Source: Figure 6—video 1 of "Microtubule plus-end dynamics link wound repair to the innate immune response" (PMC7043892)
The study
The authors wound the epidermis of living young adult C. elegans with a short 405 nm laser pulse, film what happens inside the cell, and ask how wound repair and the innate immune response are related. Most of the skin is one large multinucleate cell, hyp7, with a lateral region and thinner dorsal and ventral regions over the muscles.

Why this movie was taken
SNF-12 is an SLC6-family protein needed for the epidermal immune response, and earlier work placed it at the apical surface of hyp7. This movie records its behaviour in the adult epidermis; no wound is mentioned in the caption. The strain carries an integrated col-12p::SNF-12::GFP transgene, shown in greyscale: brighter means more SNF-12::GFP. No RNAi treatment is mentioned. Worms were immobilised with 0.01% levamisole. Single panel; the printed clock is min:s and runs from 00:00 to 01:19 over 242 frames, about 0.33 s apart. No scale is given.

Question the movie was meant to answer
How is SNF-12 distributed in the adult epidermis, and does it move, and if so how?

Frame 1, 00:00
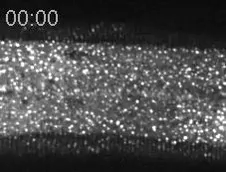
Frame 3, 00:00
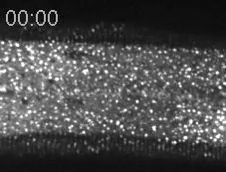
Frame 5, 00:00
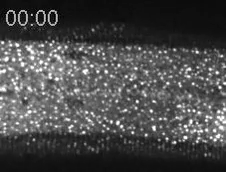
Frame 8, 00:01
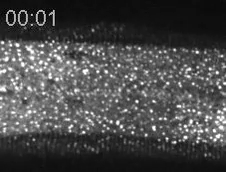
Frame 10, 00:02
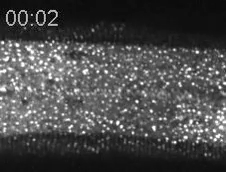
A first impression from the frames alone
Stable puncta and transverse rows may be one apical membrane-domain system, not a vesicle pool. Frames: bright puncta keep their places for 79 s in the thick lateral region and over the muscles, where dimmer signal forms closely and regularly spaced transverse rows. At least one lateral file near the border is also transverse and keeps its spacing. Established knowledge: the cuticle has circumferential furrows, hemidesmosomes occur over muscle, and folded apical plasma-membrane microdomains contacting the cuticle (meisosomes) have been described in adult worm epidermis. Inference: many SNF-12 puncta could be such surface folds, which would explain confinement without docking and the ordered rows over muscle. SNF-12 gathering at wounds would then require release from, or rearrangement of, a fixed surface domain rather than just redirecting vesicles.

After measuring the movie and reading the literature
Skin immune-protein dots hold still; membrane-fold identity unlikely
In one worm's skin most dots of the tagged immune protein SNF-12 keep their places for over a minute and fine cross-body rows lie over the muscles, as the authors reported, but published marker tests argue against the dots being meisosome folds of the surface membrane, which nobody has tested directly.

What is missing comes first: nobody in the papers I opened co-imaged SNF-12 with the meisosome marker VHA-5 or a furrow collagen, and this single-channel movie cannot identify a membrane compartment. It shows one animal.

What is seen: the lateral hyp7 epidermis is filled with SNF-12::GFP puncta that mostly stay put. Of 296 puncta linked throughout, 204 end within 1 px of their start and 10 move more than 2 px; 144 of the 440 starting puncta were not followed to the end. A check without linking agrees: 71% of starting positions are still occupied against 16% by chance. RAB-11 endosomes fail the same stability measure within seconds. Displacement keeps growing slowly and neighbours shift nearly independently.

Fine transverse rows lie over ventral muscle, with a 4.4 px period in six of six epochs. Their long-range order is not significant. Dorsal rows have a different peak, 5.5 px. Lateral strips away from the border do not share the row frequency or phase, and the suggested lateral file is one local group. A single ordered system is therefore not supported.

The source paper already reports the core observation and cites this movie: clusters are mostly static or vibrating, and banded over the dorsal and ventral regions.

The meisosome reading conflicts with two published results. SNF-12 did not colocalise with PIP2, though in the same apical plane. Meisosomes overlap strongly with PH-PLC1delta and are almost absent over muscle and beneath seam cells, where SNF-12 puncta are visible. Joining these papers is inference, and the PIP2 result has no number.

The best account is a separate apical compartment that depends on microtubules, since tba-2 knockdown lowers cluster number (6 worms per condition) and recruitment (12 and 10 wounds). Spastin also removes clusters, but those worms are dumpy, which weakens that argument. Puncta over muscle vary more along rows than across (ratio about 3.7 ventrally and dorsally), but only 18 of 31 and 9 of 14 individually do so, and stricter linking removes the significance. I do not rely on this.

A further caution comes from Figure 6 supplement 3: under the snf-12 promoter the signal looks nearly diffuse before wounding. The bright puncta may depend partly on the transgene, although recruitment to wounds was seen with the other tagged forms.

A PIP2-poor surface domain stays possible, and 'vesicles' in the Discussion is unproved. The score is low because the observation is published and the specific reading is disfavoured.

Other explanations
(1) Puncta are meisosomes, one fold system: about 7%. For: apical, stable, lateral-rich; furrow mutants and Spastin worms are both dumpy, and Spastin worms lose SNF-12 clusters. Against: meisosomes overlap strongly with PH-PLC1delta and CAAX and are almost absent over muscle and beneath seam cells, while SNF-12 shows no PIP2 overlap and lies over muscle and seam. (2) Another, PIP2-poor plasma-membrane domain: about 15%. For: apical plane, near-immobility. Against: microtubule-dependent recruitment to wounds; no direct test. (3) Bright puncta partly produced by transgene overexpression: about 25%, not exclusive with the others. For: snf-12p::SNF-12::GFP looks nearly diffuse before wounding. Against: the authors saw recruitment with all the tagged forms; exposure and copy number differ. (4) Rows set by furrows or hemidesmosome bands instead of cytoskeleton: about 30% for the row part; same direction, no furrow marker imaged. (5) Compression, display or drift artefact: under 3%.

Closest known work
PMC7043892 (opened, source) is the nearest: same static apical clusters, banded rows, no PIP2 overlap; it leaves the compartment undefined. PMC10010689 (opened in passages, same group, 2023): meisosomes are stacked apical membrane folds, positive for VHA-5, CAAX and PH-PLC1delta, complementary to hemidesmosomes, unaligned in adults; passages returned no SNF-12 localisation. PMC11925461 (opened in passages): SNF-12 downstream in furrow-damage signalling, no meisosome localisation in the passages. PMC3409374 opened, no match. Dierking et al. 2011 not available. Left as new: only weak measurements (no shared lateral lattice; possible creep along rows).

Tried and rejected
Lateral Fourier peaks: broad, no transverse lattice. Long-range row order: p=0.29. Phase match of muscle rows to lateral strips: none away from the border. Same row spacing dorsally: not found (5.48 against 4.38 px). Directional creep as a firm result: dropped, since 18 of 31 is near even and stricter linking gives an interval including 1. Physical spacing: no scale bar. Numerical shape comparison with PIP2 domains: not completed.

